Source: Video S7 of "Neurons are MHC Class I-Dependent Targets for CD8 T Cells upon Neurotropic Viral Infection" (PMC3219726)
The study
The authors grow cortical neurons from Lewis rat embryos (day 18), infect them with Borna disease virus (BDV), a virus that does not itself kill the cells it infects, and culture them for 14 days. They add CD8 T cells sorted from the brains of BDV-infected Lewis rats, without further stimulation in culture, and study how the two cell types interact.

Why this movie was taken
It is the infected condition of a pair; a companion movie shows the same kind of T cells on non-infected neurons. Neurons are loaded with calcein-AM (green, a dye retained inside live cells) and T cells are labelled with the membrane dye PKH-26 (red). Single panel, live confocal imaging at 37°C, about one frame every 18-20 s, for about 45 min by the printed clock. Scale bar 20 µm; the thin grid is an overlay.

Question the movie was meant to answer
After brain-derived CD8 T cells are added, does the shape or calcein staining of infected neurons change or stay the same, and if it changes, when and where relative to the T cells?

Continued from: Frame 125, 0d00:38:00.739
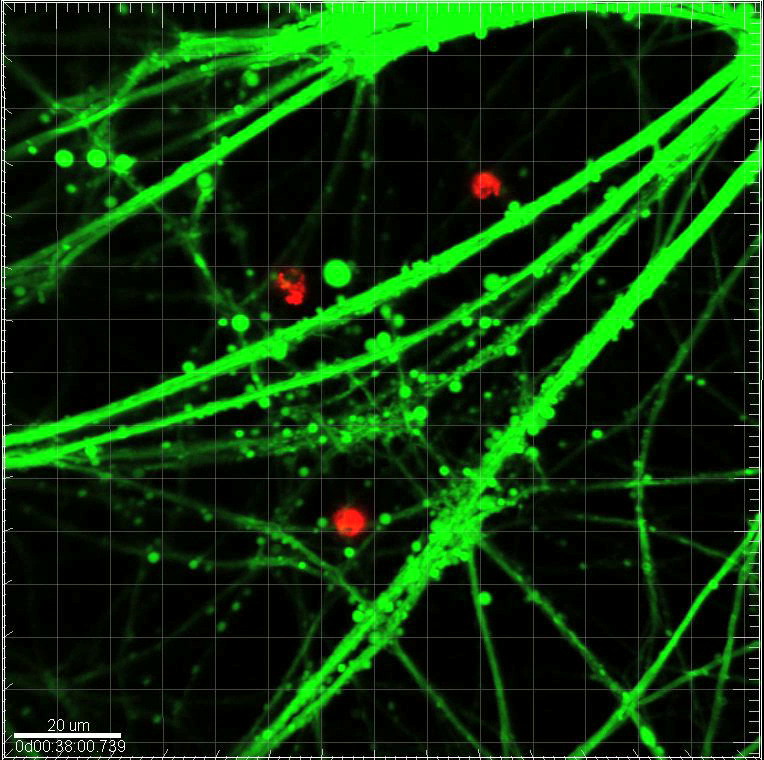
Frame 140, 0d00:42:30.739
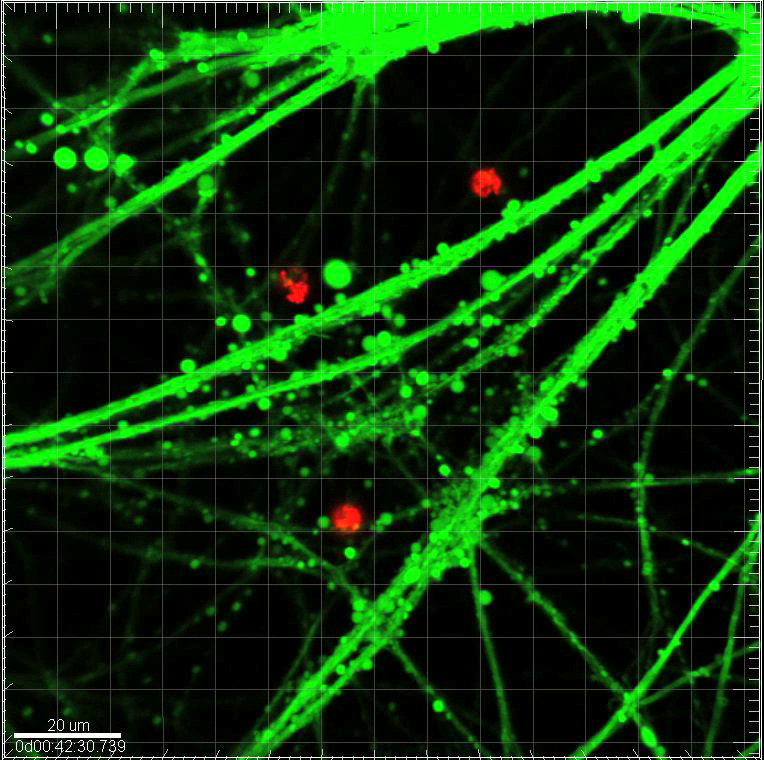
The infected neurons keep beading, and the injury now reaches processes that had been mostly smooth, while nearly all swellings still hold calcein. From about 40:30 the fine strand joining the central mesh to the hub breaks up into a row of beads, and a bright varicosity forms on a neurite below the hub. Others appear on neurites beyond the hub, more than 50 µm from any visible T cell. This spread weakens the earlier picture of spared territory and suggests shared stress, such as calcium or water overload carried through connected neurites, a soluble factor or light damage.

The sphere beside the upper T cell has stopped growing at about 5 µm, so swelling there has probably reached a balance. One distant bead on a fine neurite disappears late; it may have ruptured, or moved out of focus.

All three T cells remain in place. The lower one stays round, with beads on several sides. Their arrest persists alongside the damage, but no killing event can be traced to one contact.

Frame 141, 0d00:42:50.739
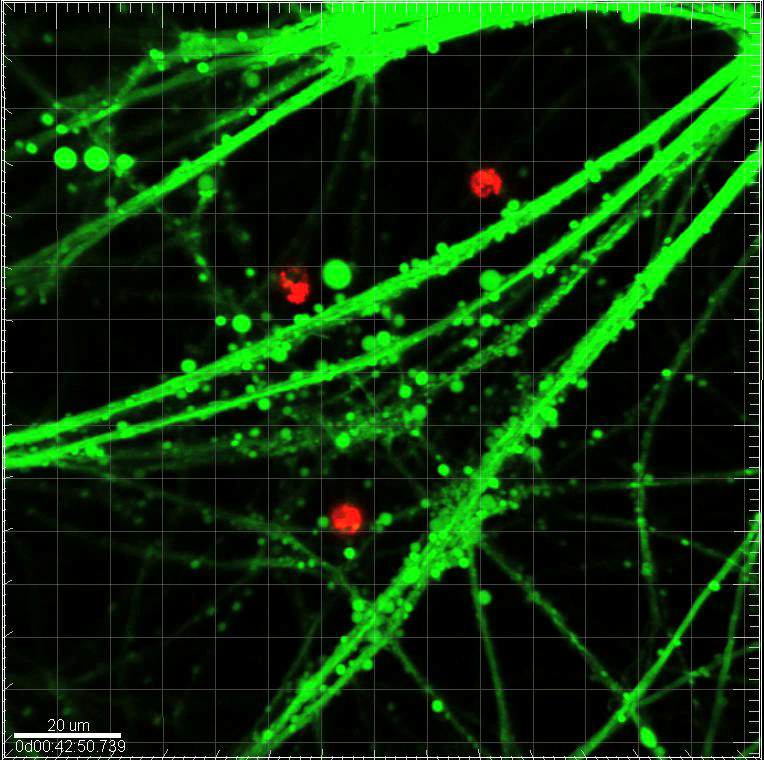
The infected neurons hold their heavily beaded state over these 20 s. The swellings stay rounded and filled with calcein, including the roughly 5 µm sphere beside the upper T cell and the row of large spheres near the upper clusters. None bursts, fuses or detaches. The sphere's steady size supports the earlier idea that swelling there has reached a plateau, at least briefly, and its retained dye means its membrane is still closed. The bundles and several fine neurites look slightly dimmer together, near and far from the T cells, so a small focus shift is likelier than sudden leakage.

All three T cells stay in place. PKH-26 in the upper one now outlines a dark interior more clearly, as expected if the dye sits in surface or internal membranes around an unstained nucleus, but focus could reveal this too. No new injury appears beside any of them, so this interval adds no evidence linking damage to a particular contact.

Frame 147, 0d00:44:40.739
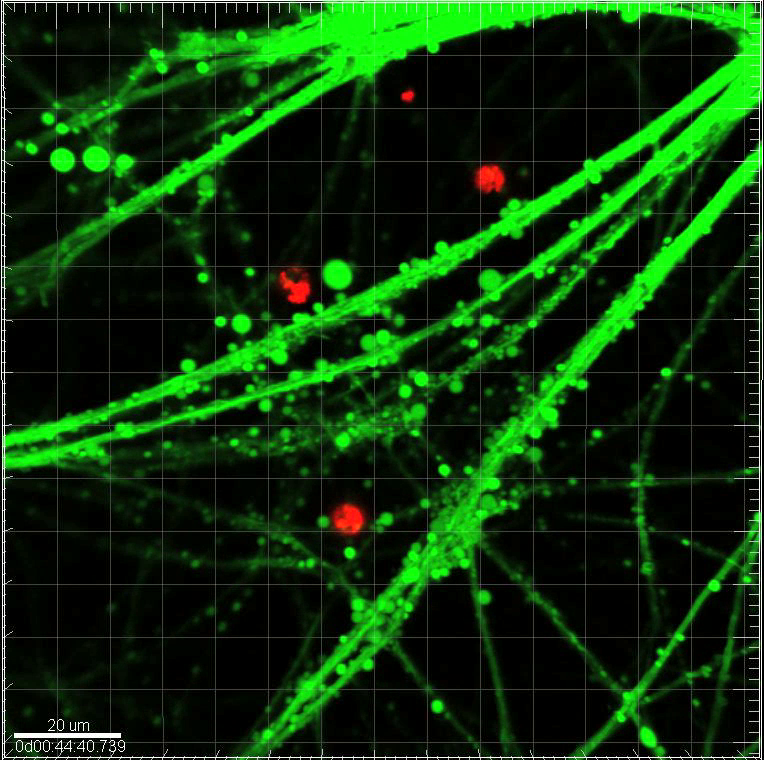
The infected neurons hold their beaded state to 44:40, with the large swellings still full of calcein and no clear burst or recovery. The sphere beside the upper T cell stays near 5 µm, extending its plateau, so severe distortion still coexists with membranes closed enough to hold dye.

A new PKH-26-positive body, only about 2.5 µm across, appears below the uppermost bundle at 43:30. It moves about 4 µm, pauses until 44:10, swings about 5 µm back up toward the bundle by 44:30, then reverses and covers roughly 6 µm in the last 10 s. That last pace exceeds typical T cell crawling in other systems, the path doubles back, and the body is smaller than the resident cells. It is probably a drifting or loosely tethered membrane fragment, or the tip of a mostly out-of-focus T cell. It appears long after beading began, so nothing suggests that it started it.

The three larger T cells remain arrested; the one near the upper bundle shifts only about 1 µm. Widespread beading therefore followed T cell addition, but this movie alone cannot establish that they caused it.

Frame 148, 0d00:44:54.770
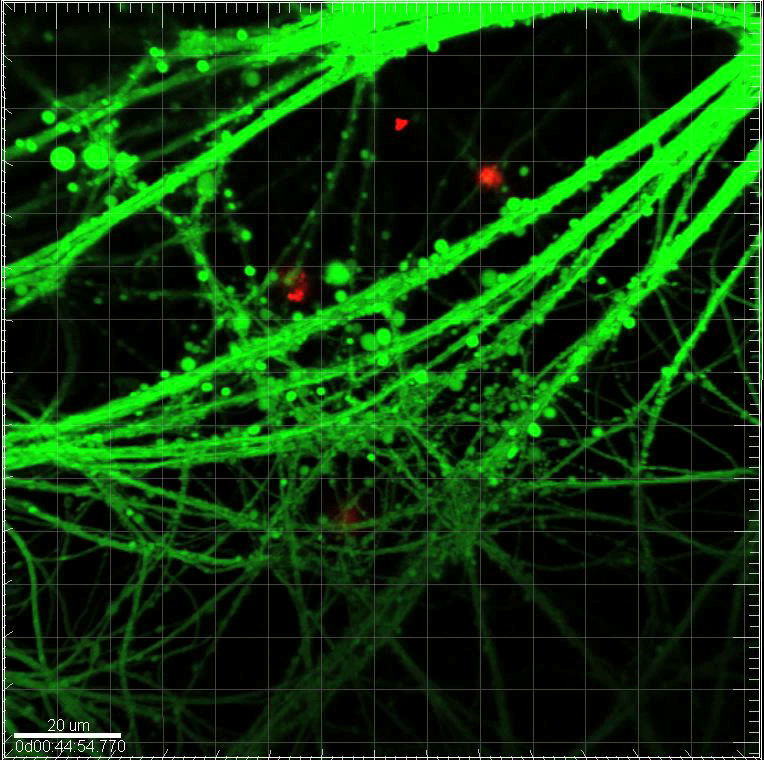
The infected neurons did not recover or regrow in these 14 s. The focal plane moved while this single frame was being scanned: the upper clusters still lie in the previous plane, while the lower neurites are seen at a different depth. Beads around the lower T cell fade together as it becomes a PKH-26 haze in the same position, so neither bead rupture nor T cell loss can be inferred.

The dense mesh of fine, calcein-filled neurites now visible below the central bundles is the mesh seen in the opening minutes, not new growth. Many of its strands have therefore stayed connected and kept dye through 45 minutes while out of view. Some look smooth, but they are dim and blurred here, and others beside them carry beads that they lacked at the start, so sparing of this layer is not established. Gaps around the lower T cell were never free of neurites.

Beads remain abundant along the central bundles and in the mesh, and the large spheres near the upper clusters stay in place. The small PKH-26-positive body moves another 5 µm or so, again fitting drift better than crawling.

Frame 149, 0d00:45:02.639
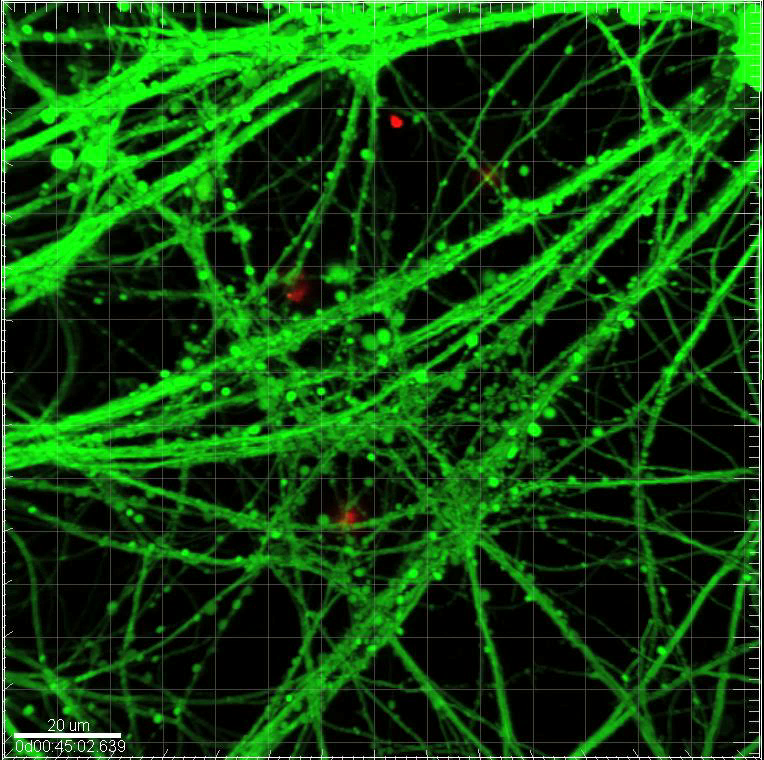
The infected neurons have not sprouted these fibres in 8 s. The whole field now lies close to the depth of the first nine minutes, so the same neurites can be compared before and after. Many are still continuous, including long processes radiating from the hub, but bundles, mesh and fine branches that began mostly smooth now carry beads, including strands far from any visible T cell. This makes the beading a real change in the neurons rather than a product of focus, and shows that much of the gradual fading of fine neurites came from the plane moving away from them. When each bead in this layer formed is unknown, because it was out of focus for most of the recording.

The T cell near the upper bundle fades to a PKH-26 haze over crossing, partly beaded neurites. It may therefore have been touching fine processes outside the earlier plane, which weakens any argument from missing visible contacts. The haze is too blurred to prove contact or a synapse. The sphere beside the upper T cell also blurs in place, so its dimming is not evidence of rupture.

The small PKH-26-positive body moves only about 1 µm; it may have lodged on something, though this still fits intermittent drift.

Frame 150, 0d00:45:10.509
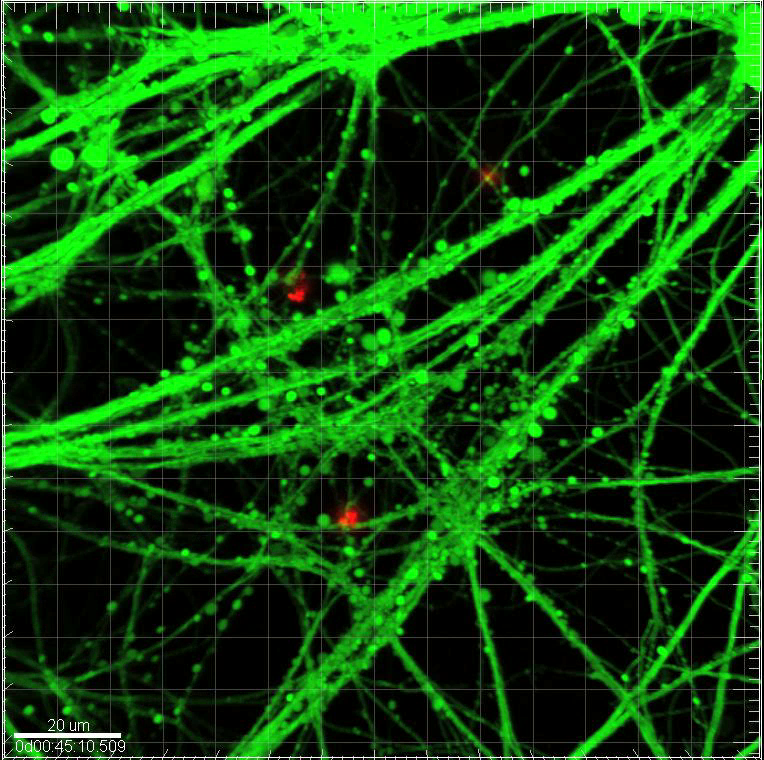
The infected neurons neither lost fibres nor formed new beads in these 8 s. The focal plane shifted slightly back toward its mid-recording depth, so some fine neurites fade while both T cells on the mesh sharpen in place. The large calcein-filled spheres in the upper-left clusters stand out again as separate bodies; they had been sharp until the focus moved half a minute before, so they persist rather than appear.

The lower T cell again shows compact PKH-26-positive lobes over the curved neurite, confirming that its earlier fading was not loss. That neurite still looks continuous and calcein-filled, although a bead sits close by, so prolonged apposition has not visibly severed it. The T cell near the upper bundle stays hazy over crossing neurites.

The small PKH-26-positive body is gone from view. It drifted away or left the focal plane, so my suggestion that it had lodged gains no support.

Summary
BDV-infected neurons begin connected and calcein-filled, mostly with smooth neurites. Two PKH-26-labelled T cells hold their positions throughout, the lower one extending and withdrawing short processes; a third probably travels about 30 µm, then stops beside an upper central bundle by 25:40. Beading is first convincing at 18:10-19:30, on a neurite descending from the hub and about 30 µm from either T cell. It spreads from about 25:40, appears within 2-3 µm of the lower T cell in the same minutes, and reaches processes beyond the hub by 42:30. Calcein-filled spheres grow to about 5 µm without clear bursting, so most swellings probably keep closed membranes while their cytoskeleton or volume control fails.

Focus drifts, in several steps, away from the fine neurites and returns at the end. The frame at 45:02 lies closest to the depth of the first nine minutes: many of the same neurites persist, now beaded. Beading is therefore real, while much mid-movie dimming was focus, so emptying of shafts into beads is not shown. The lower T cell's rounding may also partly reflect sectioning at another level of its body.

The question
Partly answered. Neuronal shape changes: 00:00 and 45:02, near the same depth, show mostly smooth, then widely beaded neurites, and 15:20, 31:50 and 42:50 show the progression. Calcein redistributes into swellings but is not broadly lost; small losses cannot be judged, because focus drifts and thick bundles saturate. Beading starts about 18 minutes into the recording and becomes widespread after 25:40. At matched depth, round swellings increase at least as much beyond 25 µm from the visible T cells as closer to them, while the neurite at the lower T cell stays continuous. In the companion movie, non-infected neurons with the same kind of T cells show no comparable network-wide beading over 65 minutes, although they have varicosities from the start and focus drifts there too. A second infected culture with T cells also beads throughout. Damage therefore goes with infected neurons plus T cells, but infected neurons imaged without T cells are still needed to show that the T cells cause it.

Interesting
1. Neurons swell without bursting: the sphere beside the upper T cell appears by 26:10 and plateaus near 5 µm. Water or calcium entry with cytoskeletal failure could do this; in excitotoxic beading of cortical and hippocampal dendrites, beads hold high calcium and hyperosmotic treatment reduces them (PMC12502544). I am confident of dye retention, unsure of mechanism. Calcium imaging, a membrane-impermeant dye, hyperosmotic medium and calpain inhibition would test it.

2. Beading does not track visible T cell contact. A soluble factor, signals spreading along neurites, unseen contacts or phototoxicity could explain this. I am fairly confident of the pattern, since the second infected culture, rendered in three dimensions, also beads throughout, though out-of-view T cells could be missed. Conditioned medium, perforin-deficient T cells and infected neurons imaged without T cells would separate these.

3. T cells remain arrested for long periods, and the third apparently stops after travelling. Arrest alone does not show recognition of viral peptide: in the companion movie a T cell also sits in one place for about 40 minutes on non-infected neurons, which stay intact around it, and CD8 T cells pause on neurites in other uninfected cultures (PMC9960285). I am confident of the arrest, not its cause. MHC class I blockade, non-specific T cells and T cell calcium imaging would test it.

